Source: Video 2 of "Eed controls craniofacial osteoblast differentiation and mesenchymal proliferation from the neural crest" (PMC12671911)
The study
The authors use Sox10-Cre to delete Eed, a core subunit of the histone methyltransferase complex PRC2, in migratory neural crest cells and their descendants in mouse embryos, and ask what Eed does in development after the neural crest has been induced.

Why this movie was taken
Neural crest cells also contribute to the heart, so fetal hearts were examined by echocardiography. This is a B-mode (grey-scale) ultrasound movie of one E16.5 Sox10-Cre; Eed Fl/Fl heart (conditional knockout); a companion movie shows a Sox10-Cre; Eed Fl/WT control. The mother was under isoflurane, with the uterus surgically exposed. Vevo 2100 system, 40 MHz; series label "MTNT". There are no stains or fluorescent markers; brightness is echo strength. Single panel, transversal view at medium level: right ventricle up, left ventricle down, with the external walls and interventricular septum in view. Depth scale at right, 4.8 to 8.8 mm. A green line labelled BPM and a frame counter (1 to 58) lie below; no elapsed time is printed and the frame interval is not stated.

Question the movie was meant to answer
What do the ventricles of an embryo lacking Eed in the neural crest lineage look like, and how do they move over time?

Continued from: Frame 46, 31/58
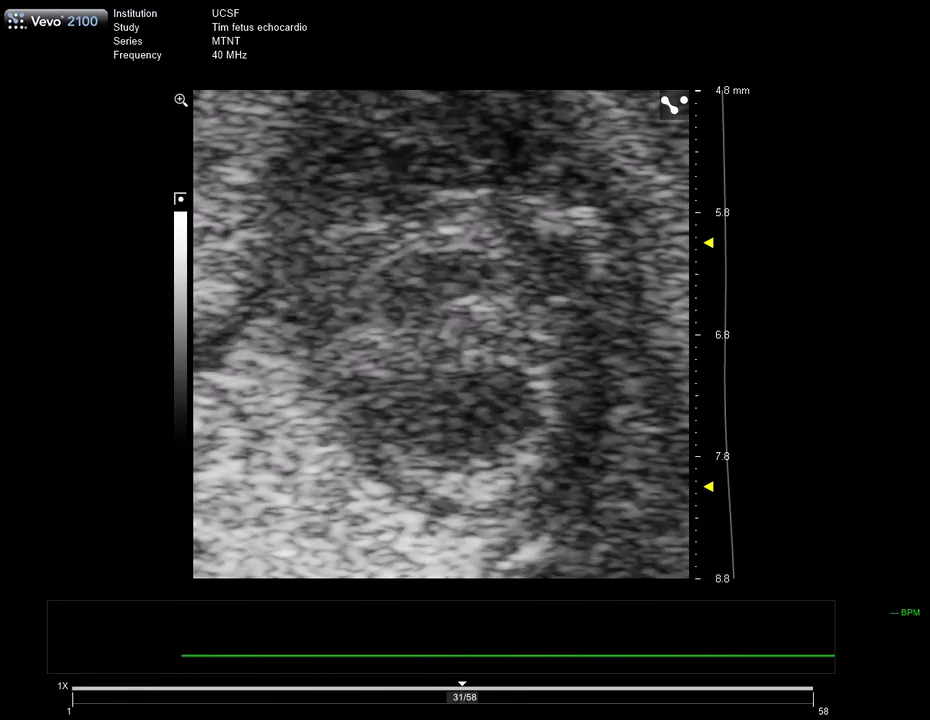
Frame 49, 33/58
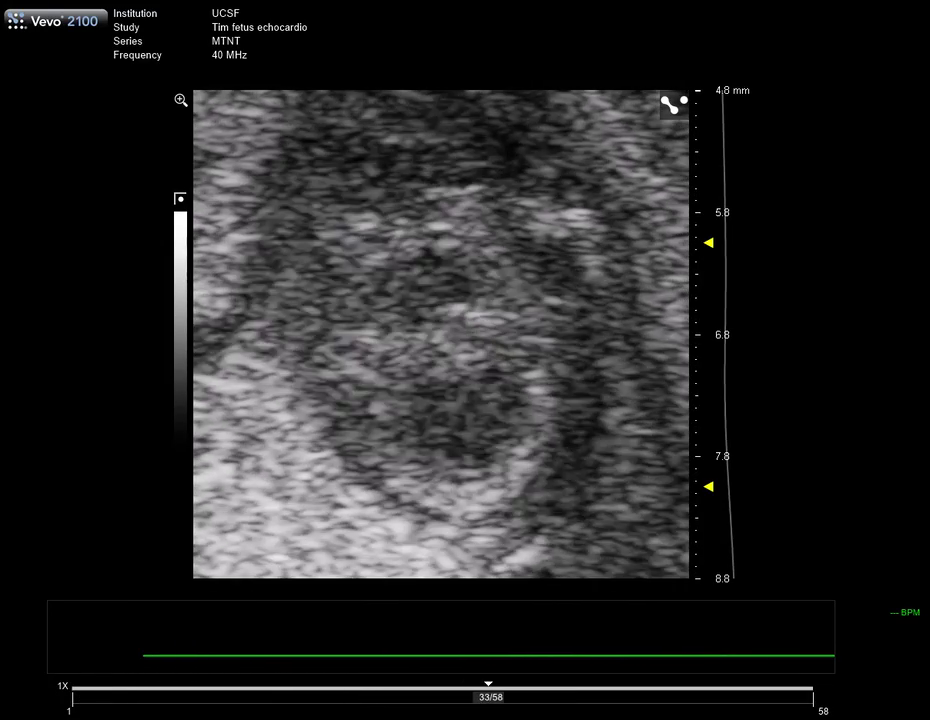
The ventricles continue early filling, the left now deepening after it first widened. Its far wall moves outward, away from the septum, mostly in the first step, and echo-poor lumen spreads into the space it vacates. The right ventricle's pocket grows darker and deeper under its outer wall, which moves slightly farther from the septum, while the curved line beneath that wall breaks up. The septum barely shifts, so the free walls again account for most of the expansion.

The same width-then-depth order occurred around 18/58. It could reflect fibre layers untwisting before the wall recoils outward, though a repeated tilt through the plane would look similar. Falling calcium and detaching cross-bridges presumably still allow the expansion.

A short echo-bright strand crosses the side of the left lumen away from the bright lateral wall, then shrinks to a spot, probably a trabecula or papillary muscle passing through the plane. Outside the far wall, a thin echo-poor line moves outward in step with the inner border, as an interface attached to the heart would, perhaps the epicardial border or pericardial space. If it is the epicardial border, the far wall is about 0.4 mm thick here, trabeculae included.

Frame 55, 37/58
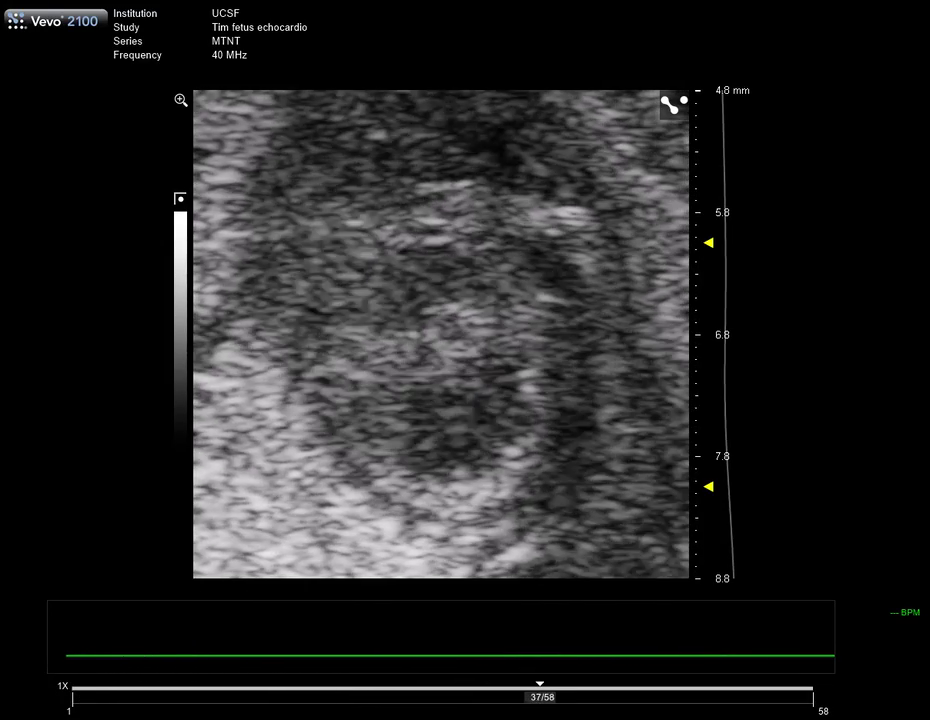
Both ventricles complete early filling and settle into the third near-pause of this record. The left lumen spreads a little farther away from the bright lateral wall in the first steps, then its outline hardly changes. The right ventricle's pocket widens into a broad echo-poor band while its outer wall gains only slightly.

With calcium presumably low and cross-bridges largely detached, the muscle is probably passive, and the remaining atrioventricular pressure difference is too small to stretch it much. The lateral wall edges inward on the display, but echoes outside the heart shift by about the same amount, so the heart is drifting with its surroundings and the wall itself is still. The pause is therefore a true mechanical rest in this plane.

The echo-bright strand in the left lumen disappears, so it is no fixed landmark. The thin line outside the far wall becomes fainter but keeps its distance of about 0.4 mm from the inner border while it can be followed. The 14-frame cycle holds, and would place the next atrial push near 40/58.

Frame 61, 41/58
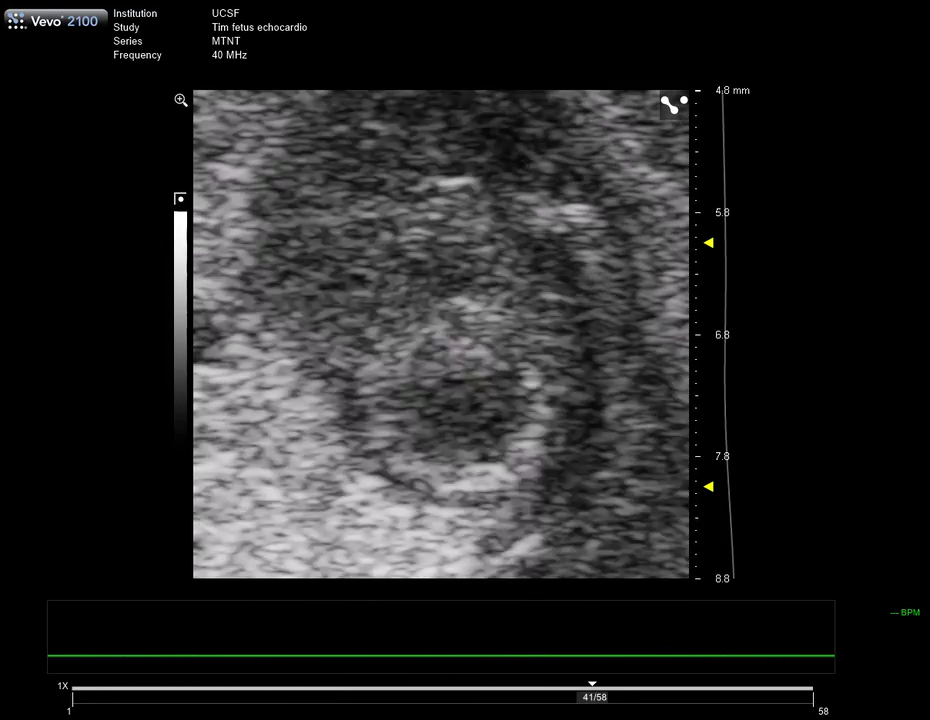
The ventricles receive a third atrial push and then both start to contract. After one quiet step, the right ventricular outer wall moves away from the septum over two steps, by about 0.11 mm, while the left lumen broadens and its far wall gains only about 0.03 mm. The septum again stands out as an oblique band between fuller chambers. The presumed push starts about one frame before the predicted 40/58, so the beat is roughly, not exactly, 14 counted frames.

In the last step the left far wall rises by about half of its full systolic travel, and the side opposite the bright lateral wall closes in, leaving a compact core with a grey rim. The right outer wall covers more than a third of its own travel in the same step, although its echo-poor space remains open because the chamber had just been stretched. Both sides therefore seem to be activated within the same frame, with the right a little behind in shortening.

A thin echo-poor line stands out outside the left rim and has moved inward with it, as expected of an interface attached to the wall, perhaps the epicardial border or pericardial fluid. Whether this timing reflects Eed loss cannot be read from this plane alone.

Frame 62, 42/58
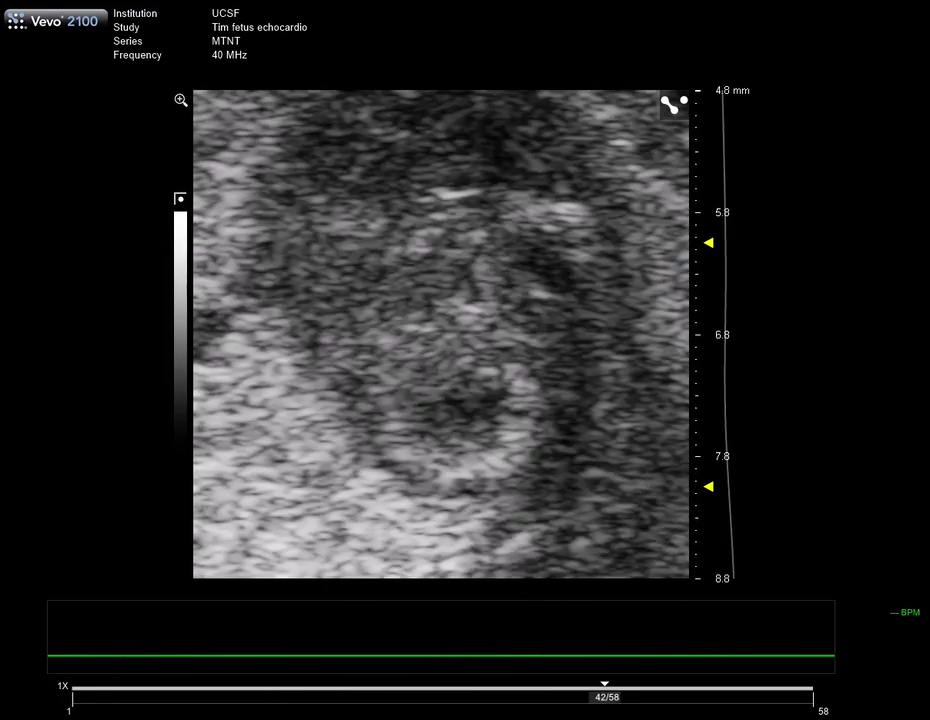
Both ventricles continue to contract, the left now reaching its inner limit while the right still has some shortening left. The right outer wall moves about 0.11 mm toward the septum, as much as the left far wall moves in this step, and echoes crowd the space beneath it, including a short bright streak that is probably trabeculae drawn together. An echo-poor pocket persists at its lateral edge, so the chamber is not yet fully emptied in this plane.

The left lumen shrinks to a darker core beside the lateral wall, with the opposite side closing in most. The lateral wall seems to jump inward and its echo band broadens, but most of the jump is shared by tissue outside the heart; its own inward movement is only about 0.03 mm. The contraction is therefore still uneven around the left ventricle.

Walls converging from several sides relative to their surroundings favour true shortening over drift. Calcium is presumably near its peak, with cross-bridges cycling. The right side trails by only a fraction of a frame at mid-contraction, which is near the limit of this sampling and could reflect slower force rise or tilt.

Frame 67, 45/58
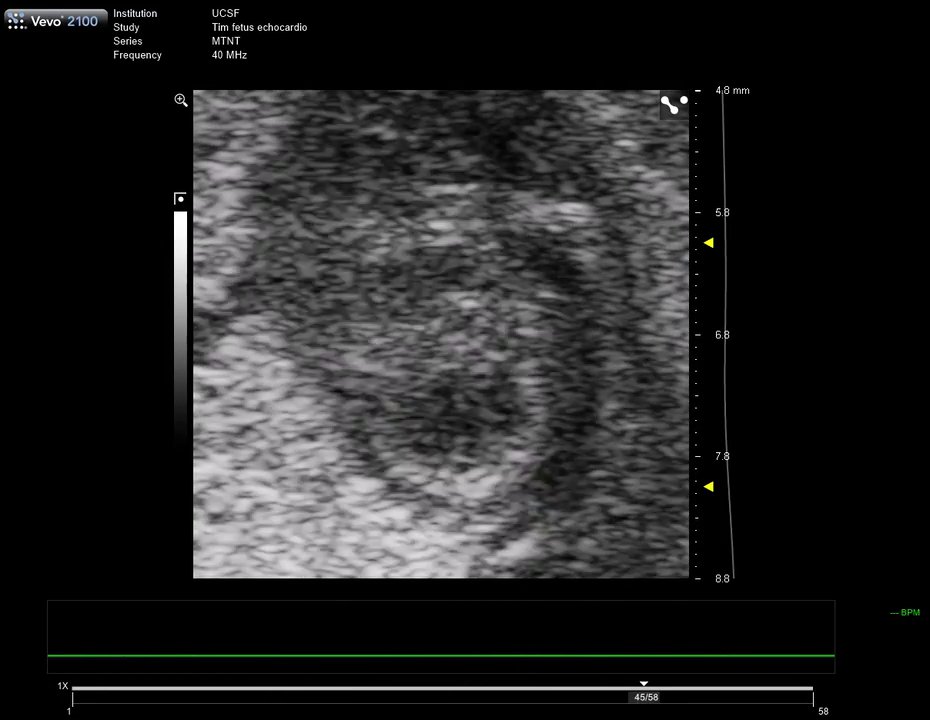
Both ventricles finish contracting and enter the third clear relaxation of this record. In the first step the right outer wall completes its inward travel, about one frame after the left, with echoes arched beneath it, while the left lumen stays compact, slightly greyer and perhaps just starting to broaden. In the next step the left lumen spreads away from the bright lateral wall and an echo-poor crescent opens on the right under a curved line, probably the inner face of its wall. Last, the left lumen deepens as its far wall moves outward by about 0.11 mm and the right pocket widens; the lateral wall moves outward only slightly once the shift of surrounding tissue is allowed for.

Falling calcium and detaching cross-bridges presumably let elastic recoil draw atrial blood in. The left's width-then-depth order recurs, and the two chambers reopen nearly together, so any right-sided delay lies in finishing contraction more than in relaxing.

The curved line returns about 13 frames after 31/58, supporting a beat of roughly 13 to 14 frames. Mutant relaxation is repeatable; whether its speed is normal cannot be told without a frame interval.

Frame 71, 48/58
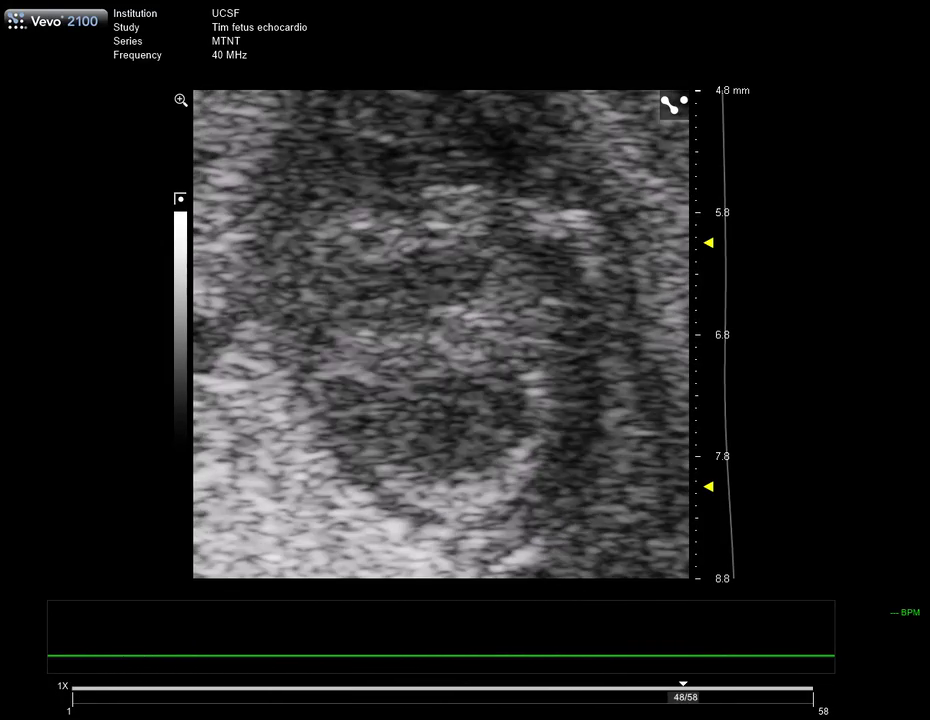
Both ventricles complete early filling and approach the fourth near-pause. The left far wall moves outward by about 0.05 mm over the first two steps and then stops, while the lumen also spreads a little farther from the bright lateral wall. On the right, the echo-poor pocket broadens into a band. The outer wall seems still and the septal echoes seem to sink, but tissue on both sides of the heart also moves about 0.06 mm deeper; relative to it, the right outer wall moves outward by about 0.05 mm and the septum returns toward the left by about 0.04 mm. The right ventricle therefore gains its space from both walls in similar, small amounts.

As recoil is spent and the atrioventricular pressure difference falls, the relaxed muscle presumably becomes passive.

An echo-bright spot appears briefly in the left lumen at 46/58, about 13 frames after the strand near 33/58. Its return makes a trabecula or papillary muscle crossing the plane with each beat more likely, though speckle remains possible. The filling sequence is repeatable in this mutant; its speed cannot be given without a frame interval.

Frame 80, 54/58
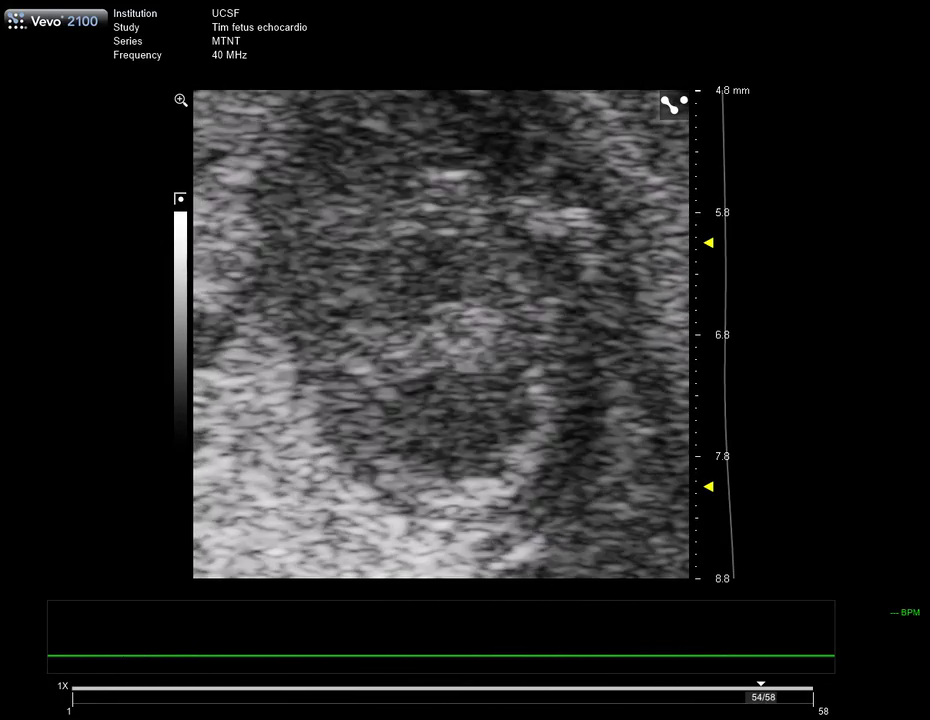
The ventricles rest through most of this interval and then probably receive a fourth atrial push. Up to 52/58 both outlines change little. In the next step the right ventricular outer wall moves about 0.11 mm away from the septum and then holds, while the space beneath it becomes deeper but greyer. The left far wall moves outward in that same step, by about 0.07 mm, and by 54/58 has gone back toward the septum by about half of this. Since the right wall also stops expanding, that return is probably the first hint of left shortening, though it is too small to call systole.

This push comes about 14 counted frames after the one at 39/58 to 40/58, so the rhythm remains near 14 frames. The right ventricle again takes up the larger share along the beam, presumably lengthening its sarcomeres before activation, while greyer echoes could come from incoming blood or trabeculae.

The left does take part this time, at least as much as in the earlier pushes. The mutant ventricles thus distend in a fourth cycle, each time just before they contract.

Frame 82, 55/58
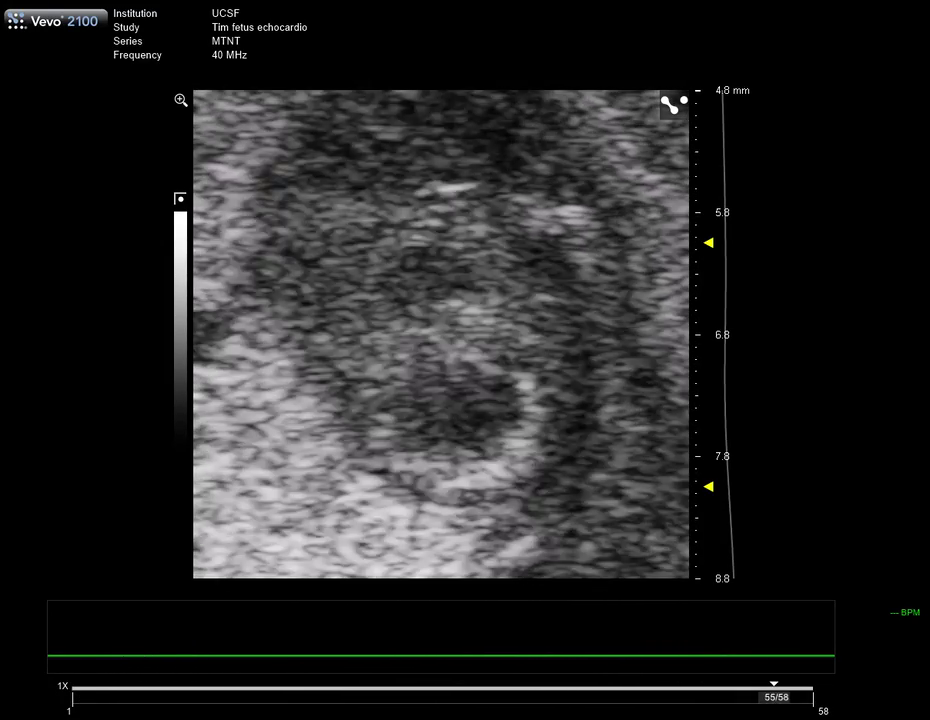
Both ventricles contract clearly in the fourth systole, the left slightly ahead. The left lumen closes in most from the side opposite the bright lateral wall, where a grey rim of probably thickening muscle and compacted trabeculae replaces echo-poor space. The far wall rises by about 0.15 mm, and the lateral wall moves inward slightly, which makes the small rise at 54/58 more likely an early sign of shortening. The right outer wall moves about 0.12 mm toward the septum in the same step, roughly half of its usual travel, yet patchy echo-poor space persists beneath it. The right therefore shortens in step with the left but is less far along.

Calcium is presumably rising and recruiting cross-bridges after the atrial push. The left reached a similar stage at 41/58, 14 counted frames earlier, supporting regular pacing.

The thin echo-poor line outside the left rim moves inward with the wall and stands out more strongly. It rides on the wall through the beat, so it is probably an interface on the heart's surface that contraction makes easier to see. Coordinated contraction recurs in this mutant.

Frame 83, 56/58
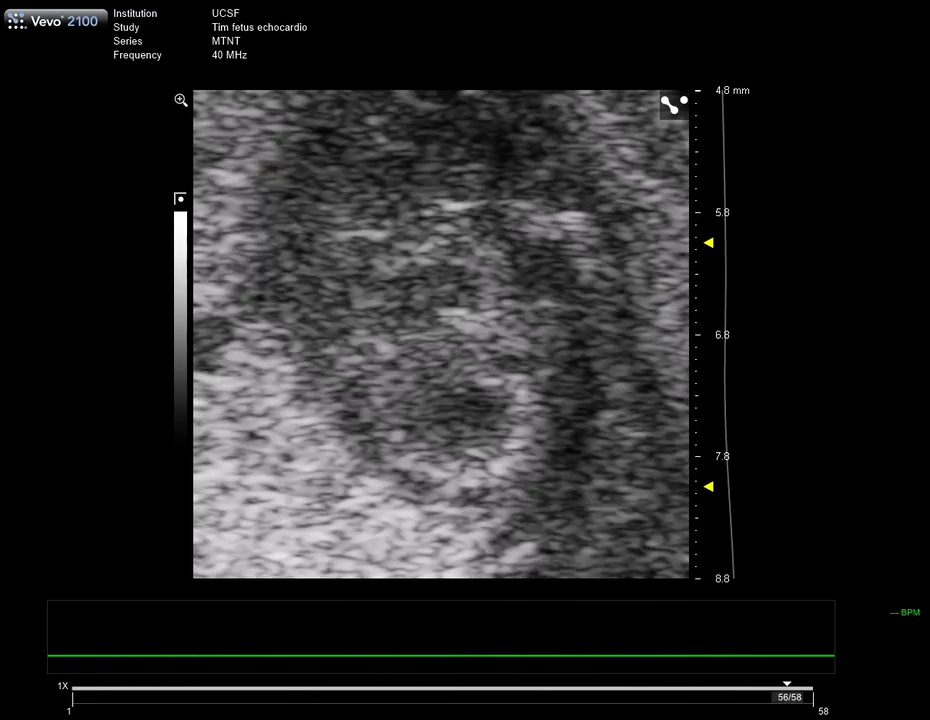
Both ventricles keep shortening, the left to its smallest lumen and the right toward its limit. The right outer wall moves about another 0.09 mm inward relative to surrounding tissue, and the patchy echo-poor space beneath it fills with short bright streaks, probably trabeculae drawn together as the wall thickens. The left lumen shrinks to a smaller, greyer core as its lateral wall shifts further inward and its far wall rises by about 0.11 mm. The whole field moves briefly away from the probe in this frame, which exaggerates the right wall's step and nearly hides the left wall's.

Calcium is presumably near its peak, with cross-bridges cycling in both walls. The right wall's progress trails the left's by a fraction of a frame, as it did at 42/58, 14 counted frames earlier. Both walls started inward together at 28/58 and moved together at 55/58, so a separate late activation of the right ventricle is not needed; slower force rise, a heavier load or recurring tilt would serve.

The greyer left core may be crowded trabeculae or blood, so residual volume cannot be judged.

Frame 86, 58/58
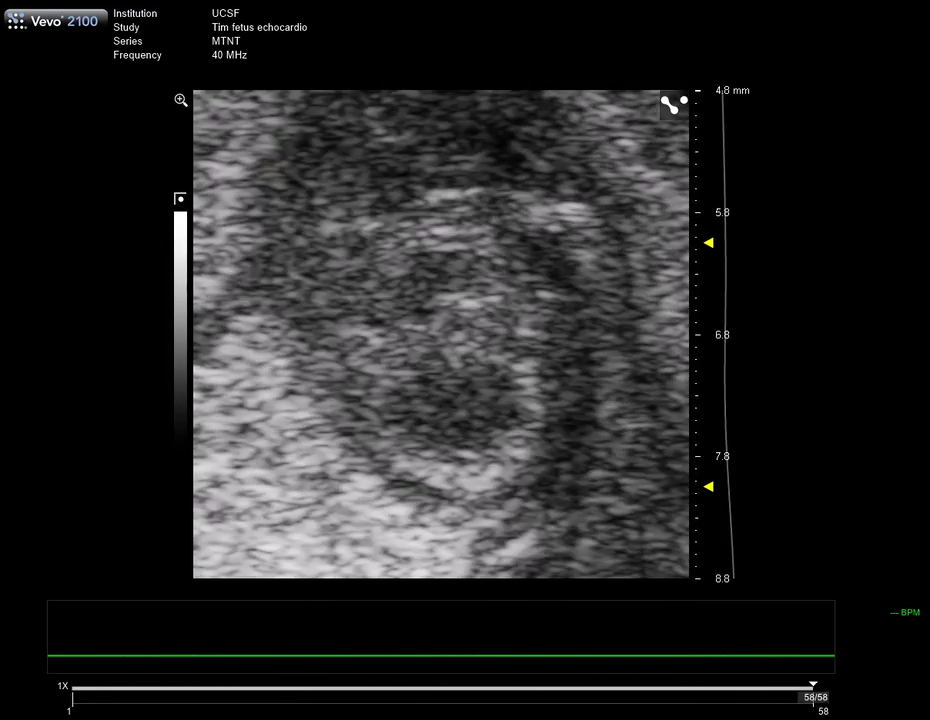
The ventricles complete their fourth contraction and begin to relax as the record ends, the left about one frame first. At 57/58 the right outer wall is still moving inward, with echoes arched beneath it, while the left core has already enlarged a little. In the last step an echo-poor pocket reopens under the curved right-sided line, and the left lumen enlarges further as its lateral wall edges outward. The left far wall looks nearly still on the display, but the whole field moves toward the probe at the same time; relative to surrounding tissue the wall has moved outward by about 0.1 mm, so left deepening has begun. The same shift accounts for part of the right wall's movement toward the probe.

Cytosolic calcium is presumably falling and cross-bridges detaching, with recoil starting refilling. The left was smallest about one frame before the right wall reached its limit in the first and third beats too, but not clearly in the second, so the right ventricle tends to finish later without a constant delay.

Four regular cycles show that this mutant heart contracts and relaxes repeatedly. One plane with indistinct borders cannot show that its structure or pumping strength is normal.

